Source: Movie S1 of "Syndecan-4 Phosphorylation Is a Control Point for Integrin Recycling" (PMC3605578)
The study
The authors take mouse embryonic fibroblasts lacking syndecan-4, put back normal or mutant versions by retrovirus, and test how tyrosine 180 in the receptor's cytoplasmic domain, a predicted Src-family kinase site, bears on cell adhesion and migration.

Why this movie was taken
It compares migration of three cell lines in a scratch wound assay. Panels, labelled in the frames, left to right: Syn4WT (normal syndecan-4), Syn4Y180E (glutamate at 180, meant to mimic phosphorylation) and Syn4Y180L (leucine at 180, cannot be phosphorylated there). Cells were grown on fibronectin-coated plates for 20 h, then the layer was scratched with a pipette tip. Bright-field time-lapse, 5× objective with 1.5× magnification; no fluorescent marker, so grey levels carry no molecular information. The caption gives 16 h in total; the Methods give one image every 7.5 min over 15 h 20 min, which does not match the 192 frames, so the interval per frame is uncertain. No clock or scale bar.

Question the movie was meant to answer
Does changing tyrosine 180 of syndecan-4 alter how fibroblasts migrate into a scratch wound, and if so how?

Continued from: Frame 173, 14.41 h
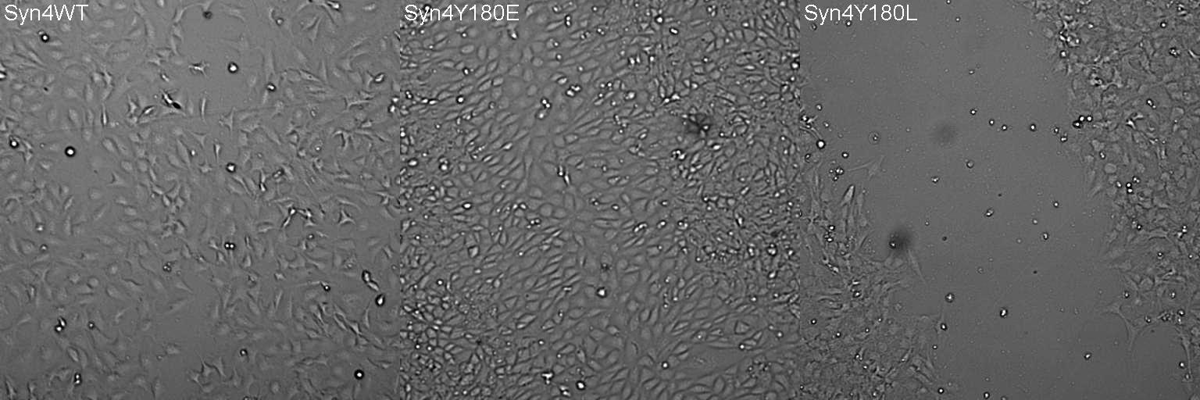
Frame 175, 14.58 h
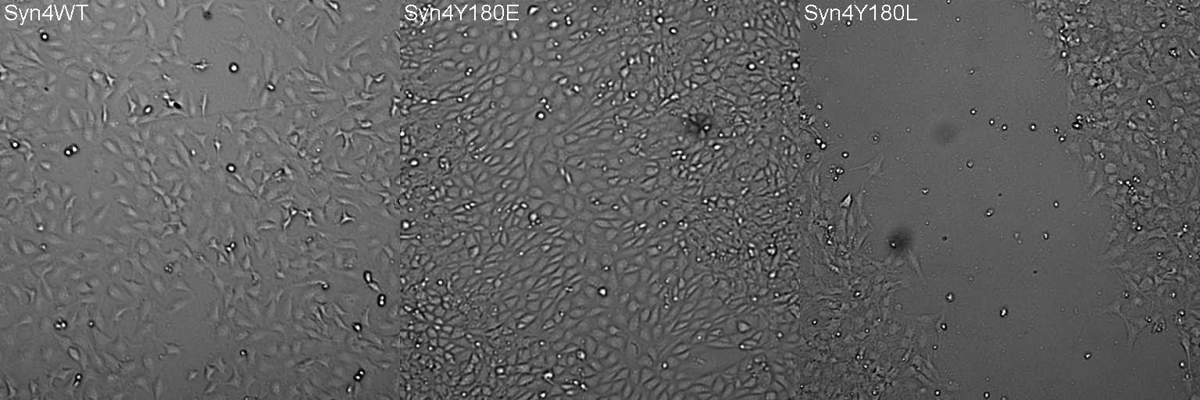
Over these ten minutes cell division stands out more than migration, and it shows how quickly a WT fibroblast splits once rounded. One round WT cell in the left part of the layer turns oval and then becomes a clear doublet, and two others toward the lower right do the same by the end. This sequence fits anaphase elongation followed by actomyosin-ring cytokinesis. A spindle-shaped cell between those two shortens into a bright, compact body, probably entering mitosis. A pair already formed in the middle of the layer pivots, and its two bodies only begin to lose their round outline at the end, so re-spreading on fibronectin lags behind separation.

In Y180L, the upper-left margin cell that was narrowing keeps contracting into a bright, triangular body. It is not yet round, so contraction and mitotic entry both remain open. The neighbouring tailed cell and the star-shaped cell opposite hold their shapes without visible travel, and the wound stays wide. The Y180E layer remains closed, with a few cells rounding.

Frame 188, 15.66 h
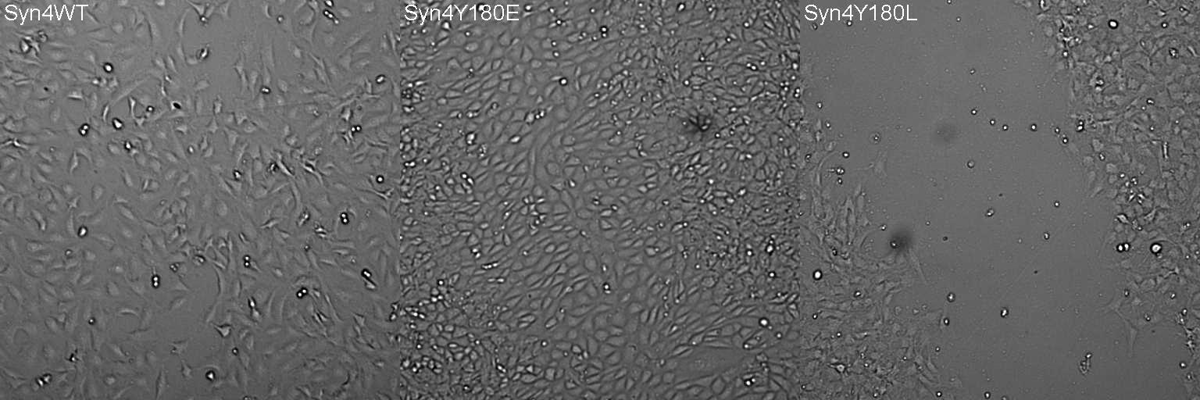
Y180L cells at both margins now pass through mitosis and release adhesions, so they can still dismantle and rebuild them. One flat edge cell on the right contracts from about 14.7 h, is round by 15.3 h and splits by 15.7 h. The cell behind it rounds more slowly, leaving thin processes that look like retraction fibres still tethered to the matrix. Lower down, another cell rounds, divides and its daughters turn angular again within about an hour. The triangular upper-left cell was dividing too: without rounding fully, it becomes two bodies by about 14.8 h, and both flatten and draw apart by 15.3 h, which rules out simple contraction.

The tailed cell beside it thins its tail from about 15.2 h to a bare filament by the end, so its rear does let go, yet its body hardly moves forward. Poor rear release alone therefore explains its slow travel less well; a front that does not pull or persist fits at least as well. Mitotic release is driven by the cell cycle, so adhesion turnover during migration could still be abnormal. A granular cluster slides away past the star-shaped cell, probably as loose dead-cell remains; that cell extends its process slightly, with little travel.

WT cells keep dividing and infilling singly. Y180E stays closed while the Y180L wound stays wide, consistent with an effect of tyrosine 180, though unequal starting gaps and densities limit that comparison.

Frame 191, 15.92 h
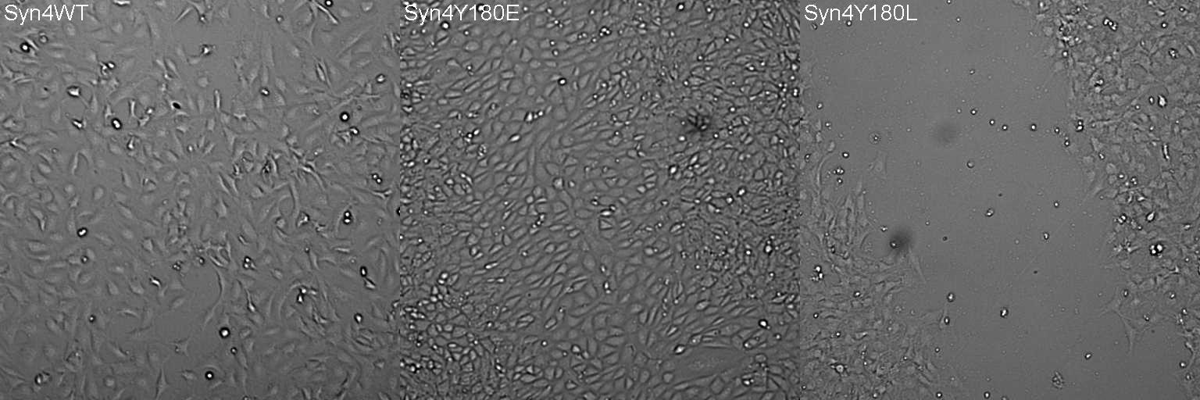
The Y180L cells at the right margin finish dividing and rebuild adhesions within minutes, yet the wound edge does not follow. The edge cell's daughters, round at 15.66 h, turn lobed by 15.75 h and flatten with short spiky processes by 15.92 h, probably as cortical tension falls and integrins re-engage fibronectin. The slower cell behind splits by 15.83 h, then looks three-lobed, so a blebbing daughter or an abnormal division are both possible. Just above, an angular cell passes through a doublet, while its neighbour becomes more compact. The star-shaped cell hardly moves. At the opposite margin, the tailed cell loses nearly all that remained of its tail, again without its body moving forward.

In WT, a new round cell appears low in the layer and an older doublet flattens, so division and infilling overlap. Y180E stays closed.

The lines thus differ in how they fill the gap: WT cells move singly in varied directions, Y180E cells as an aligned sheet, and Y180L cells protrude and spread with little net travel. This fits tyrosine 180 tuning migration, perhaps through adhesion turnover that is too slow or too fast without phosphorylation, but adhesions and Rac1 are unseen, and starting gaps and densities differed.

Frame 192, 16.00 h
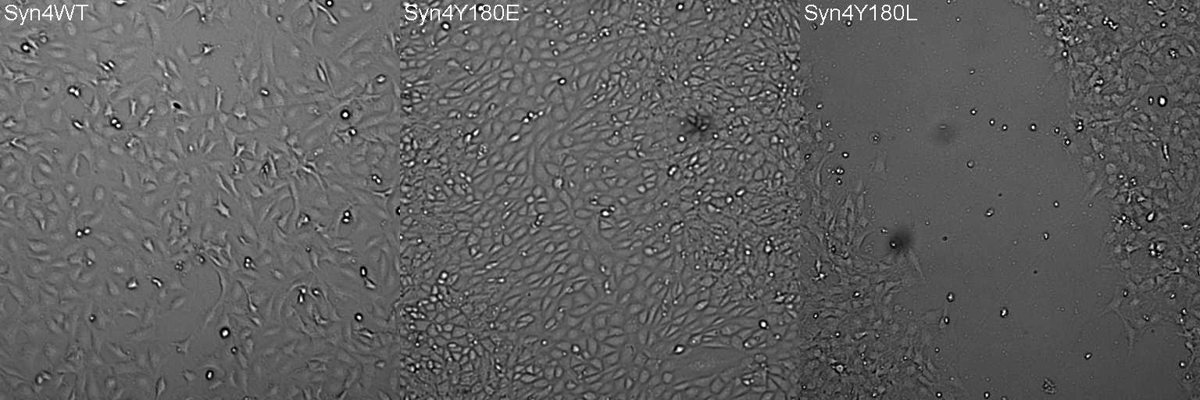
The Y180L daughters at the right margin keep re-attaching over these last five minutes, with no edge advance. One daughter of the edge cell is now flat and pale, while its sister is reduced to a small angular body with a short process. They went from round to spread in about 20 minutes, so newly divided Y180L cells can engage fibronectin and flatten quickly. The doublet just above begins the same step, putting out fine spikes toward the wound.

The three-lobed body behind them loosens into about four dimmer lobes. Blebbing daughters starting to flatten would fit, but an abnormal division or a dying cell is not excluded. Its compact, teardrop-shaped neighbour stays unresolved, and the star-shaped cell keeps its processes without moving. At the left margin, the once-tailed cell is now compact and tailless.

WT and Y180E layers barely change. The movie therefore ends with the Y180L defect looking like one of sustained travel rather than attachment, spreading or division. Slow adhesion release is only one guess: other work ties syndecan-4 that Src cannot phosphorylate to α5β1 recycling, rapid adhesion turnover and random migration (PMC3759831), so fronts that fail to hold would fit at least as well.

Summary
Syndecan-4 works with integrins as a fibronectin receptor; other work links it through PKCα and Rho-family GTPases, including Rac1, to integrin uptake and polarised protrusion (PMC3202633, PMC4179493), which a fibroblast needs to hold one leading front. The lines differed from the first hour. Y180E cells moved inward as a cohesive sheet with no lag: each front gained about half a cell width per hour at a nearly constant pace, the gap had lost about 30% of its area by 3.3 h and over 40% by 4.9 h, and rows behind the front became stretched toward it. Their margins met around 9.7–10.4 h and had knit together by about 13 h. WT cells mostly spread, rearranged and divided for the first 2–3 h, then moved in more individually and in mixed directions; away from the clump their gap narrowed at a little over half the Y180E pace. With the dispersing clump they formed a loose bridge by 8.88 h and filled most of the gap by 16 h. Y180L cells spread, protruded and divided, but their gap narrowed only by roughly a fifth, at about a sixth of the Y180E pace, mostly at the lower left. Division continued in every line, so closure combined migration with new cells. Times carry the uncertainty in the frame interval.

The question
The movie answers this partly. Altering tyrosine 180 goes with different migration: Y180E cells advance together and aligned along the closure axis, WT cells scatter in more varied directions, and Y180L cells barely advance. The 0.00, 3.27, 8.88 and 16.00 h frames show this best. It fits phosphorylation at this site promoting directed movement, with its absence impairing it. A review reports that Src phosphorylation of syndecan-4 favours αvβ3 recycling, stable adhesions and rapid directional migration, whereas a version that cannot be phosphorylated favours α5β1 recycling, adhesion turnover and random migration (PMC3759831). However, Y180E began densely packed with a narrower gap than Y180L, division added cells, and the WT clump filled its wound from within. Single-cell speed and persistence were not measured, one field per line shows no variability, and adhesions, Rac1 and phosphorylation are unseen.

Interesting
First, Y180E cells keep their neighbours and align several rows back. On a scale from 0 (random) to 1 (parallel), alignment behind the front rose from about 0.1 at the start to 0.5 by 3.3 h and 0.7 by 8.9 h, and lasted after closure, while WT stayed near 0.2–0.4. Tyrosine 180 may influence cell–cell coupling as well as matrix adhesion. I am confident of the alignment but unsure of its cause, since crowding differs. Density-matched cultures, cadherin disruption and traction-force mapping would test it.

Second, Y180L cells round up, divide and re-spread, some within about 20 minutes, yet hardly travel. Mitotic adhesion release may be separate from migratory turnover. The contrast is clear; the mechanism is not. One cell's long tail at 14.41 h suggested slow rear release, but that tail thinned and was gone by 16.00 h without the body moving forward, so front adhesions too unstable to support traction fit at least as well. Paxillin imaging and surface integrin measurements could distinguish these.

Third, an isolated Y180E cell spread and contracted, covering about a cell diameter in each of a few short bouts from about 4.5 h, in changing directions, while the sheets beside it advanced steadily. Sheet contact may stabilise its fronts. This is one cell, so confidence is low; tracking many sparse and contacting cells of all lines would test it.

